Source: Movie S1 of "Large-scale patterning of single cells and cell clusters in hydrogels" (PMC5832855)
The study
The authors develop a "drop-patterning chip" meant to place many single cells or small clusters in set patterns inside soft 3D gels, using gravity only. The chip is a closed chamber: a PDMS sheet with microwells (30 µm wide, 27 µm deep), a PDMS spacer about 600 µm thick, and a glass coverslip. The cells are the human colon cancer line HCT-116.

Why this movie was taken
To watch the transfer step live. Cells were loaded in the microwells, the chamber was filled with liquid collagen I precursor (1.0 mg/mL) and sealed, and the chip was turned upside down at room temperature. Bright-field imaging, no fluorescent marker, began right after this first inversion. The focus was kept on one cell throughout, so the plane in focus can change. The rings in the first frame are the microwells, in a regular grid. Text labels and arrows were added by the authors. The printed clock, read as min:s, runs from 00:00 to 10:39 over 17 frames. Scale bar 50 µm.

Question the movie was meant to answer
What happens to the cells at each grid position, and to their arrangement, after the chip is inverted?

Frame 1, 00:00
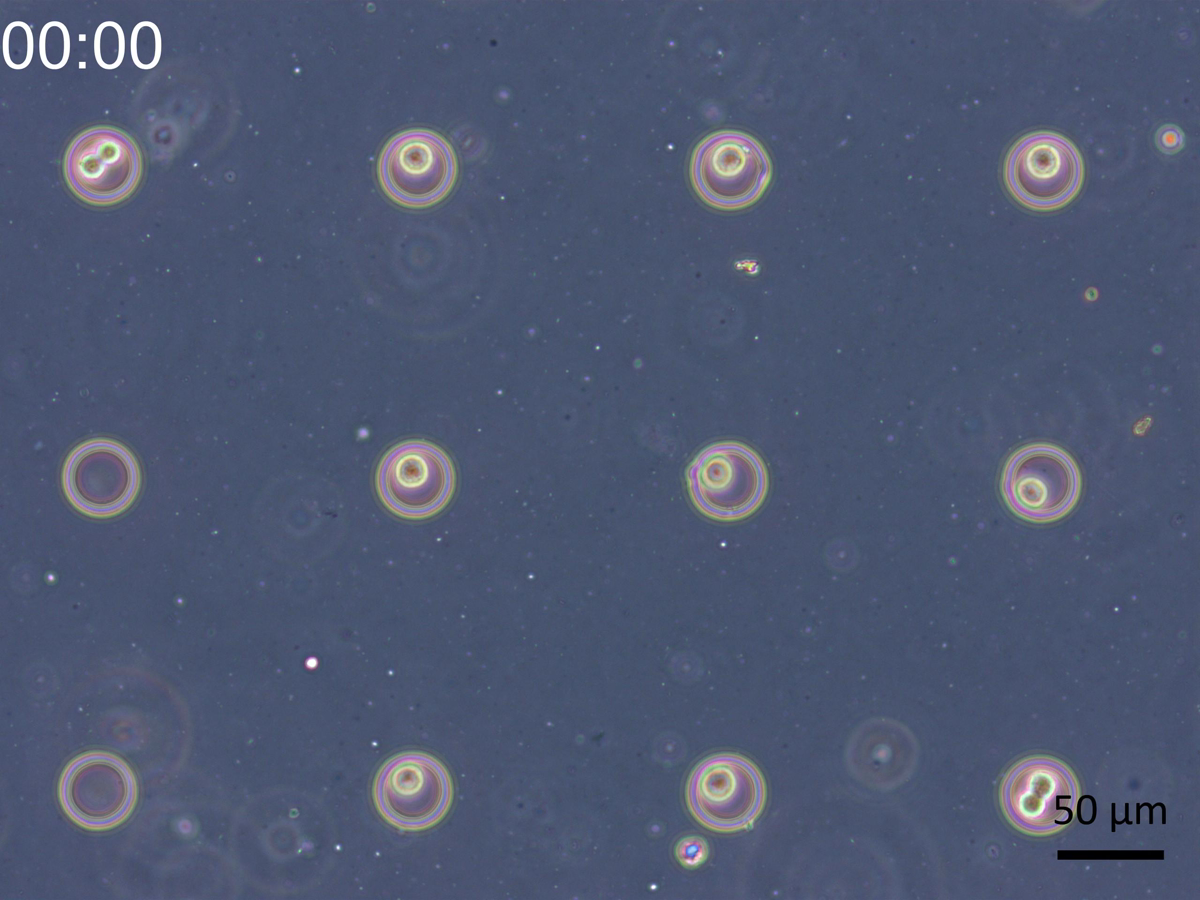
HCT-116 cells are epithelial cancer cells that normally adhere and spread, but here they are suspended and rounded, so they should behave as passive particles slightly denser than the liquid around them. Each microwell has trapped cells by settling. With the chip now inverted, the wells open downward and gravity should pull the cells out into about 600 µm of collagen I precursor. The collagen must stay liquid long enough for them to fall, then assemble into fibres that hold them. The movie tests whether cells let go of the PDMS, whether they fall at similar speeds, and whether convection or sideways drift spoils the grid.

At this moment the cells are still in register with their wells. Of twelve positions, eight hold one cell, two hold a touching pair and two are empty. The singles are round, with no visible protrusions, which argues against spreading on the PDMS. Seven of the eight lie off-centre toward the top row, probably from a slight tilt or flow. The pairs are in crisp focus with the well rims, whereas the singles form softer rings about 16–19 µm wide. In the authors' focus series through the same chip (Movie S2), cells nearer the cover slip than the focal plane look broad and soft, so the singles may already hang lower than the pairs. The pairs could be adherent neighbours or recently divided daughters; one frame cannot tell.

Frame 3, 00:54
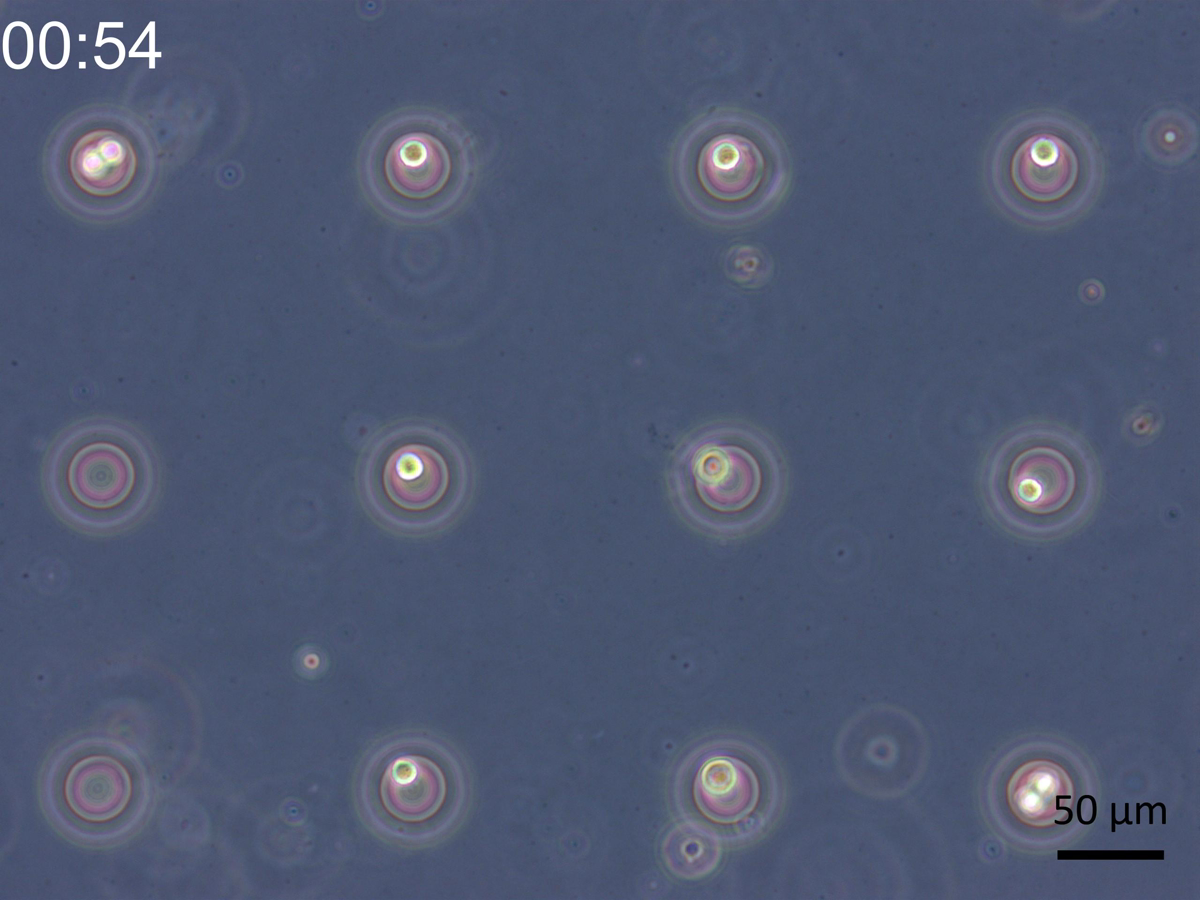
The first cells appear to be letting go of the PDMS and sinking into the still-liquid collagen, and the singles are separating in depth from the pairs. Little changes by 00:24. By 00:54 the focus has left the chip surface, so the well rims and the debris stuck between them blur. Two neighbouring singles in the third column, in the middle and bottom rows, are broad, soft rings about 16–17 µm wide, the look of cells already below the focal plane in the authors' focus series (Movie S2); the middle-row one carries a second ring and probably leads. The other six singles have narrowed to small bright-rimmed discs, as expected for cells close to the plane. Both pairs have turned into filled bright blobs, as expected if they still sit nearer the chip.

Unequal descent is expected of passive particles, because settling speed rises with size and excess density, and drag from a nearby wall or brief adhesion delays release. Sideways, every cell stays within a few micrometres of its starting place, so neither convection nor drift has disturbed the grid. Both pairs remain together, consistent with cell–cell adhesion, though the short time does not prove it.

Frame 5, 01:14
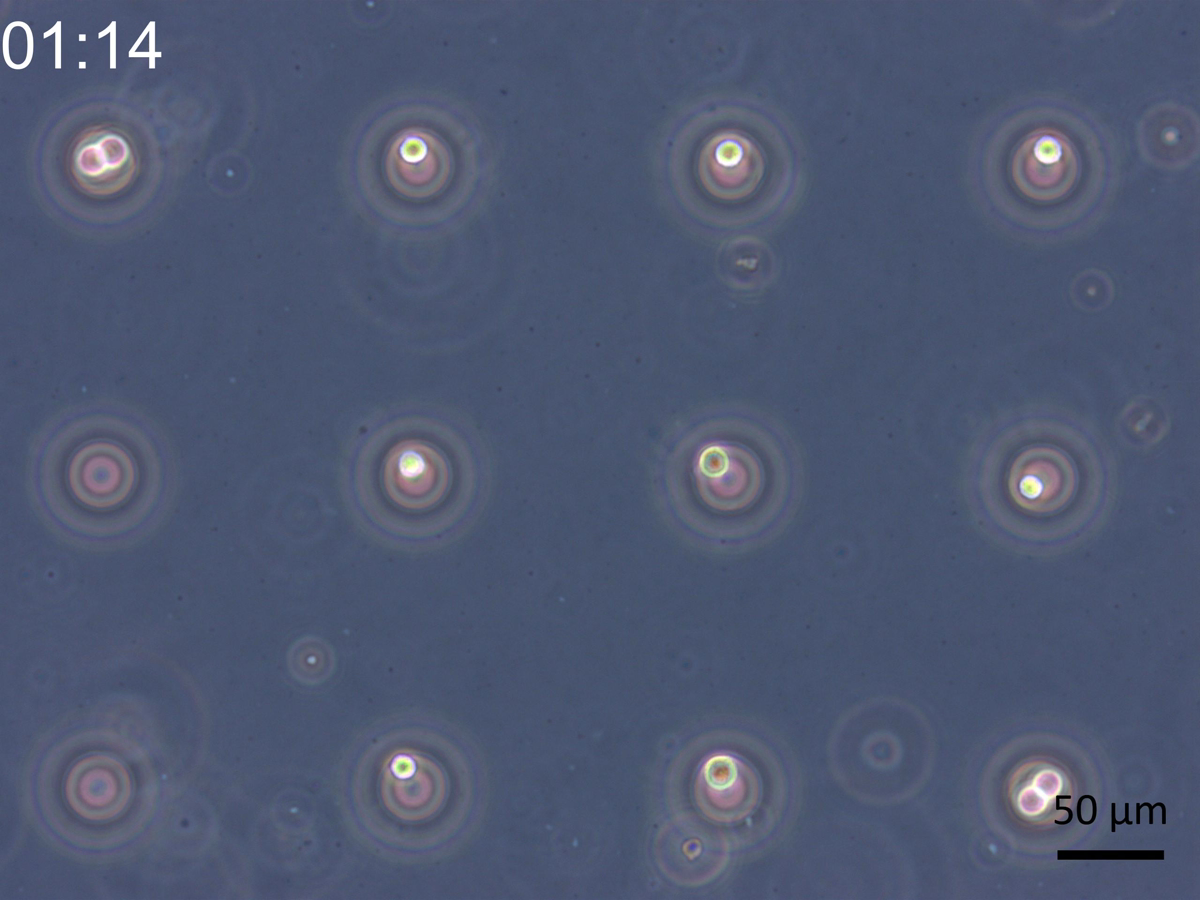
The singles are still sinking through liquid collagen, at visibly different rates, while both cell pairs are probably staying at the chip. The focal plane has moved farther from the chip, as the broadened rings around the wells show. Both pairs have opened from bright blobs into two pale-rimmed touching discs, in step with the spreading blur of their wells. In the authors' focus series (Movie S2), cells left nearer the chip pass from filled bright spots to haloed rings in this way, so the pairs look left behind rather than falling ahead. Two joined cells should settle faster than one once free, because weight grows more than drag, so their delay suggests that contact with the PDMS holds them.

The third-column middle-row single narrows from a double ring to a crisper one as the plane catches up with it, whereas its bottom-row neighbour stays broad and so keeps ahead. The second- and fourth-column singles of the middle row fill in and are probably falling behind.

Sideways shifts stay within about 2 µm, mostly toward the top row, and the pairs keep their separation. All singles remain round, as expected for passive settling.

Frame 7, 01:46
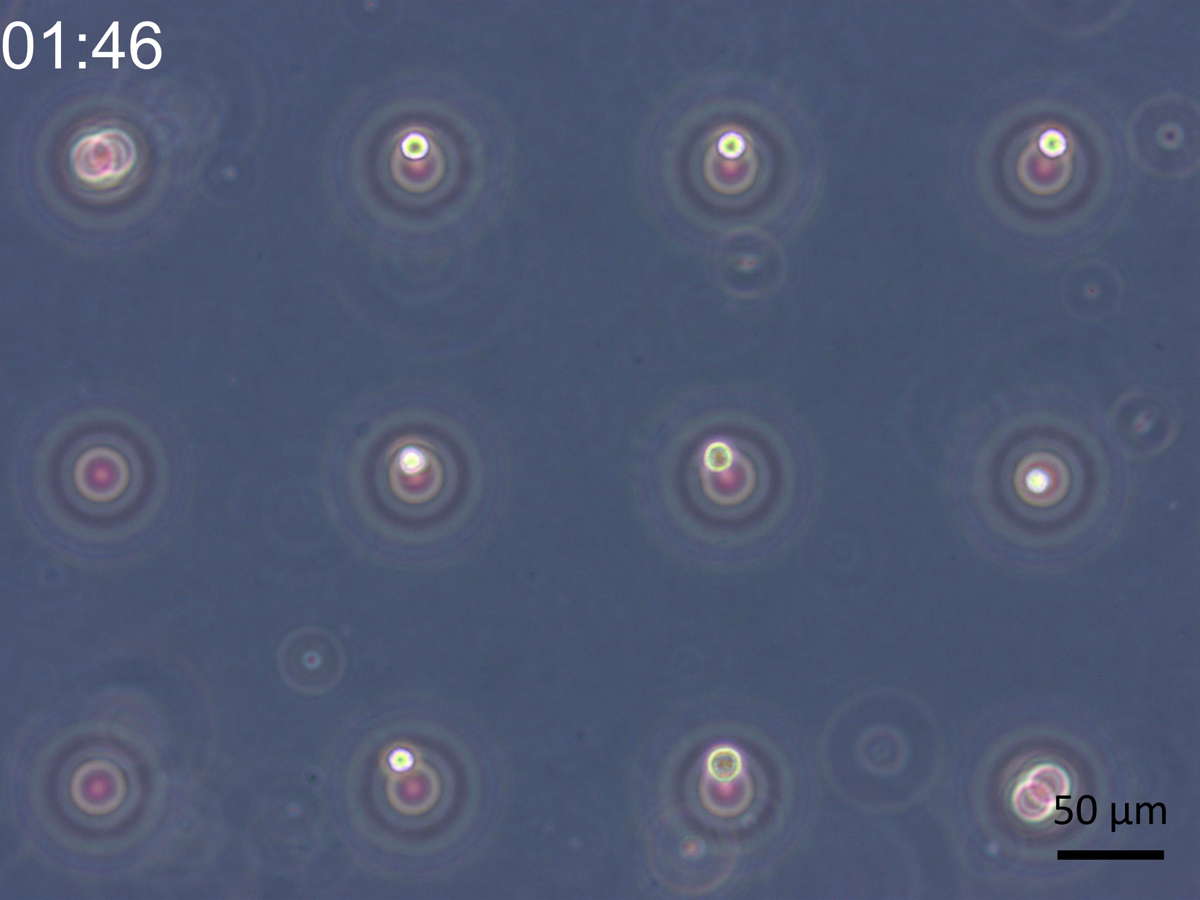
The singles move on through the liquid while both pairs are probably still in or beside their wells, so the pairs are being left farther behind. At 01:14 both were compact and pale-rimmed; by 01:46 they show broad, overlapping outlines that spread along with the blur of the wells, as expected for objects fixed at the chip while the focal plane descends. Both pairs change alike, so defocus explains the overlap better than fusion or tighter adhesion. The third-column bottom-row single stays a broad ring about 17 µm wide, still ahead of the plane, and its middle-row neighbour is slightly narrower. The top-row singles keep small rims close to the plane. The second- and fourth-column singles in the middle row are filled bright spots and lag.

All eight singles have shifted sideways by about 2–4 µm relative to their wells, mainly toward the top row, perhaps through slow flow or slight tilt. The pairs show no clear matching shift, which fits cells still held or sheltered by the wells. The drift remains small beside the roughly 150 µm spacing, so the grid is preserved.

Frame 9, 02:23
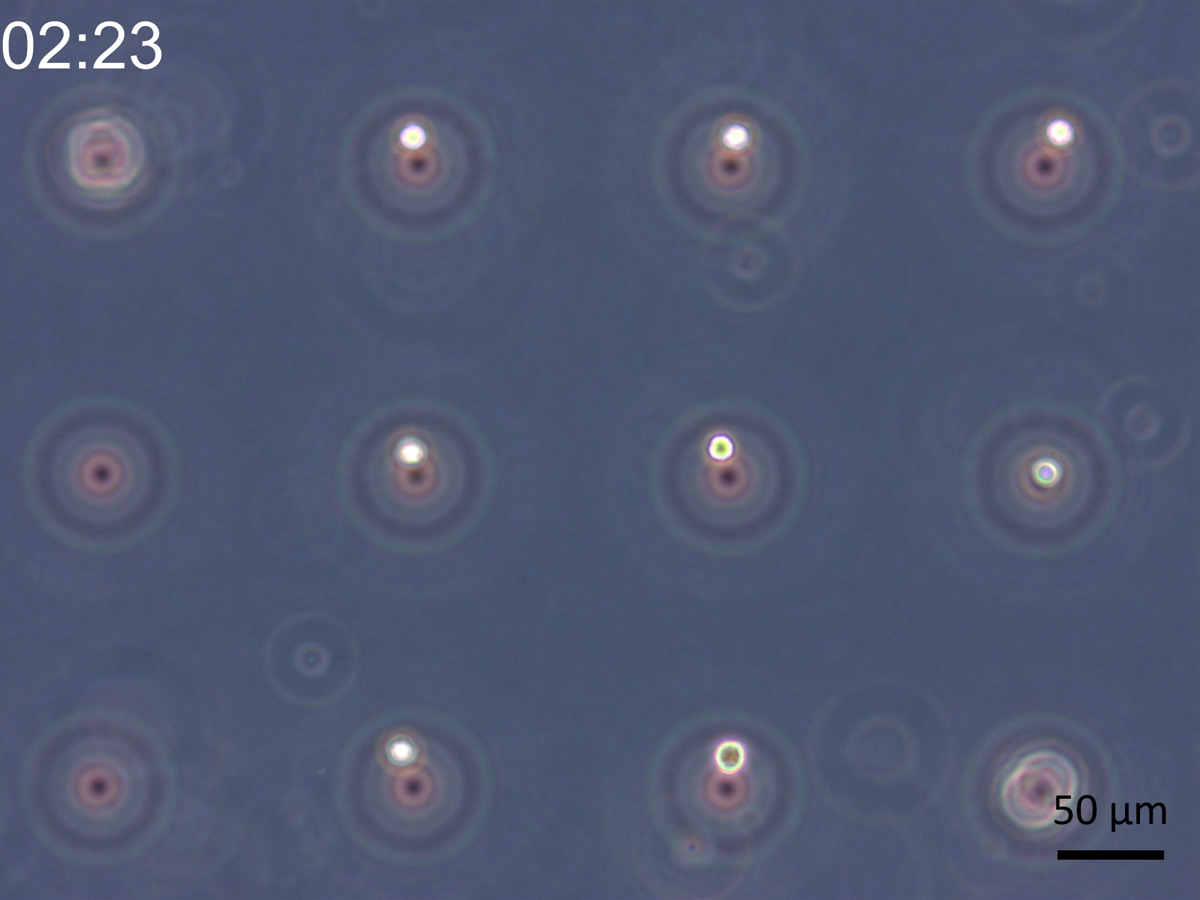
The cells keep sinking through liquid collagen, and their descent speeds are now separating even singles that had been at similar depths. The third-column middle-row single shrinks from a broad ring to a small crisp one: the focal plane has caught up with it, so this early leader is losing ground to its bottom-row neighbour, which is still slightly broader and probably the deepest cell and the one being followed. The top-row singles and both second-column singles below become filled bright spots, as expected if they lag further. The fourth-column middle single goes beyond that, from a filled spot to a small haloed ring, the look of cells well back toward the chip in the authors' focus series (Movie S2), so it is probably the slowest single. Both pairs broaden further together with their wells, consistent with their remaining at the chip.

All eight singles drift another 4–6 µm toward the top row while the wells stay put. The pairs show no clear shift, although blur limits that reading. Tilt should displace faster cells more, yet leader and laggard move similarly, so slow flow now seems likelier. The grid remains recognisable.

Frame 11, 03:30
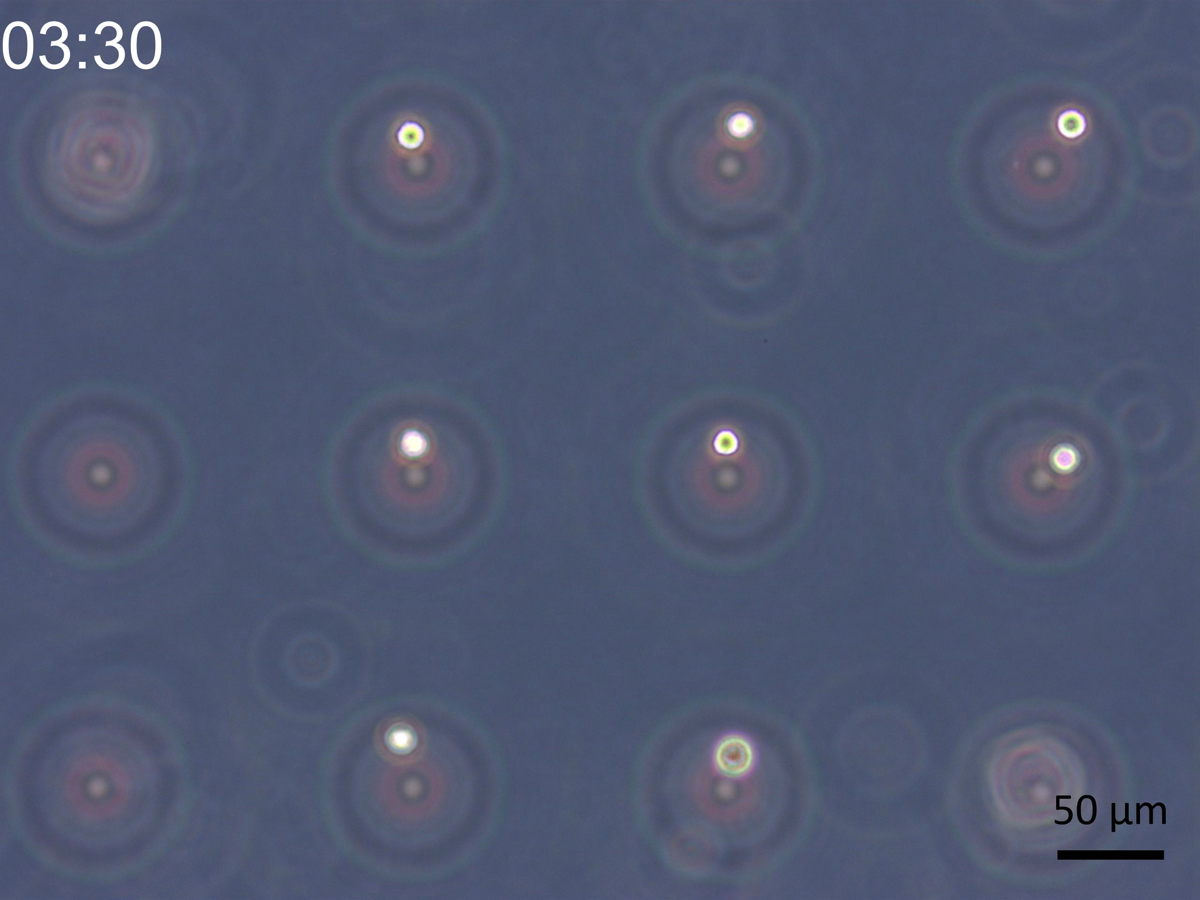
The cells keep sinking through collagen that must still be liquid, and the leading cell runs ahead of the focus. The bottom-row single in the third column widens from about 15 to 17 µm into a fainter, textured ring, so it has moved below the focal plane, which advances only a little late in this interval. The singles at top-row second and fourth columns and the middle-row third column develop defined rims and darker centres, suggesting they now lie near that plane. The middle-row fourth-column single stays a haloed disc and the bottom-row second-column one a filled spot, so both still lag. Both pairs fade into wide discs centred on their wells, as expected if they have not left the chip.

Sideways drift is uneven: most singles move about 1–7 µm, but the middle-row fourth-column cell shifts about 11 µm, toward the top row and away from the third column. The deeper bottom-row cell moves only about 2 µm. A slow cell travelling sideways faster than a deep one fits flow that varies with depth better than uniform tilt. Every cell still lies nearest its own well.

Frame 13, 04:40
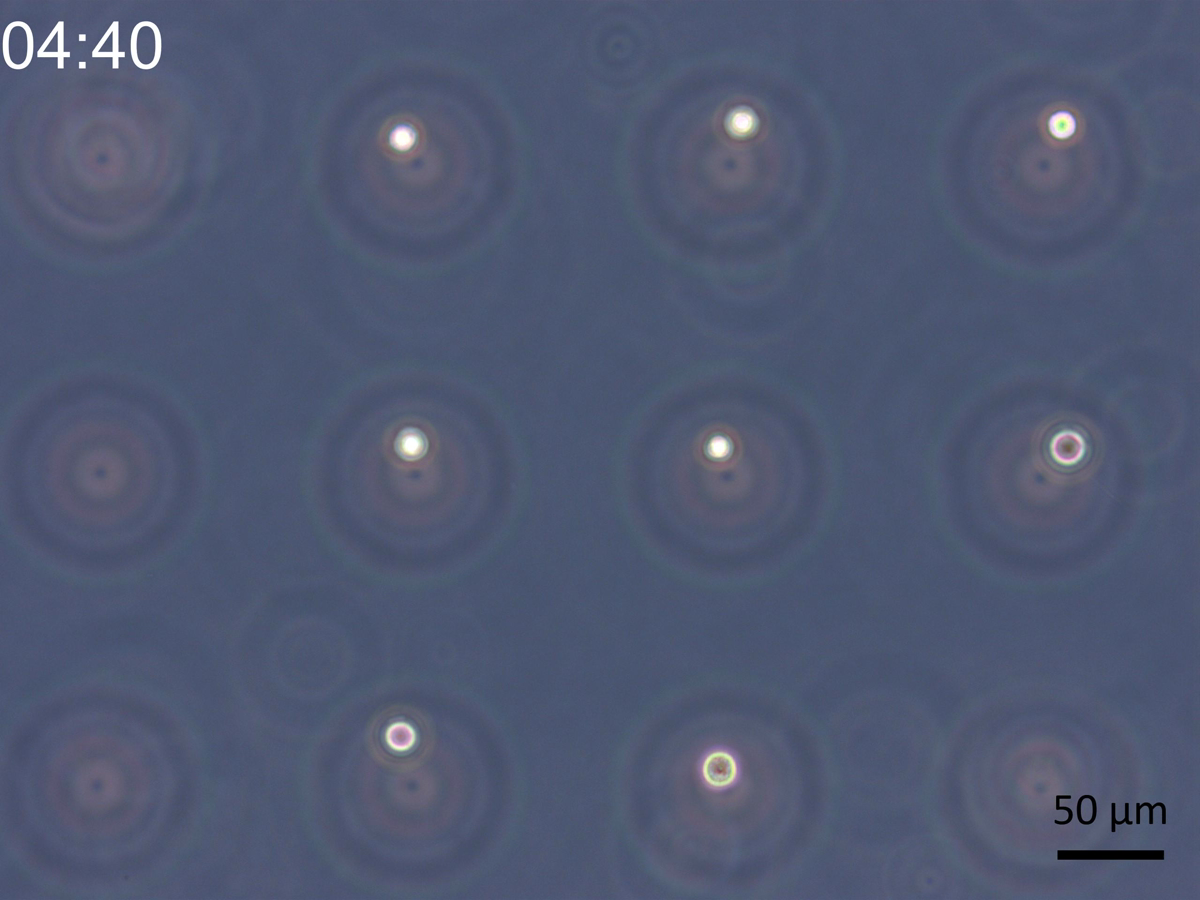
The cells keep falling through collagen that is still fluid, and the sideways flow carrying them now appears sorted by depth. The third-column bottom-row single stays the deepest, regaining a sharper rim as the focus moves down. The top-row fourth-column single keeps a small rim close behind it, while the top-row second-column and middle-row third-column singles turn into filled bright spots, lagging. The middle-row fourth-column and bottom-row second-column cells become haloed rings and are the most delayed singles.

The deepest cell has reversed, moving about 9 µm toward the second column and away from the top row. The next three move about 4 µm, mostly toward the first column, while the two slowest still creep about 1–5 µm toward the top row. Opposing drift at different depths fits weak recirculation, perhaps thermal convection in the sealed chamber, rather than tilt or active migration.

The two pairs, whose blur had matched until 03:55, now differ: the first-column pair keeps its wide disc, whereas the fourth-column pair's blur weakens sharply. That second pair may have turned in its well or begun to leave it, but its depth cannot be read. The grid survives.

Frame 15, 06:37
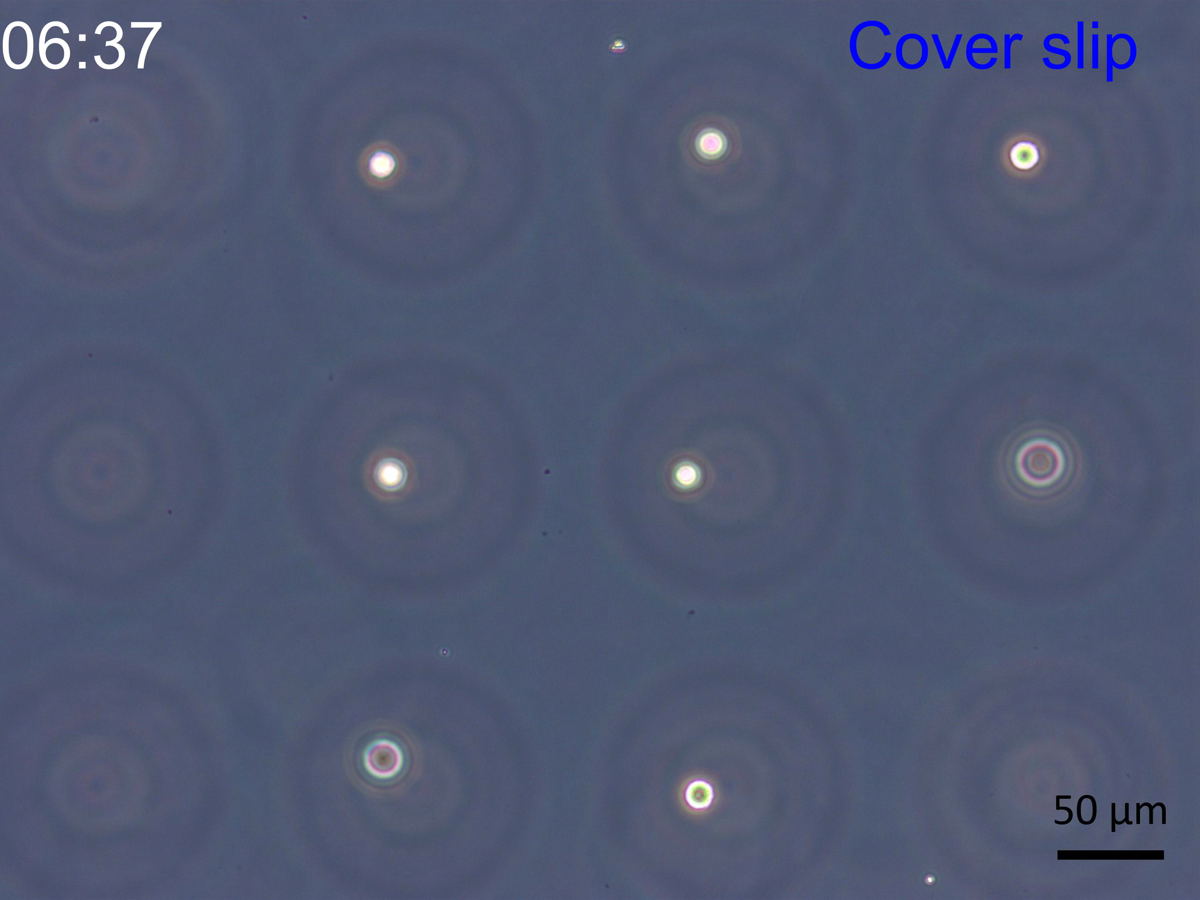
The leading cell has fallen nearly the whole chamber height: the authors mark the cover slip as in focus, and the followed bottom-row single in the third column now lies just above it or has just landed. Roughly 600 µm in under seven minutes means about 1.5 µm/s, so the collagen is still fluid. The blur around the empty wells has widened at a nearly steady pace since 01:14, which fits a steady descent of the focus, and of the followed cell with it. Other singles remain higher, the top-row fourth-column one closest behind and the two haloed ones probably highest.

No pair has reached this plane: only faint blur remains at their wells, so both are still far above it. The first-column pair is probably held in the chip by adhesion or wedging, while the position of the other is uncertain.

All eight singles drift about 14–23 µm toward the first column and bottom row, while wells and cover-slip debris stay put. Even the two laggards, which had crept toward the top row, now reverse. That supports slow flow varying with depth or time, not crawling by these round cells. The roughly 150 µm grid survives because neighbours move together.

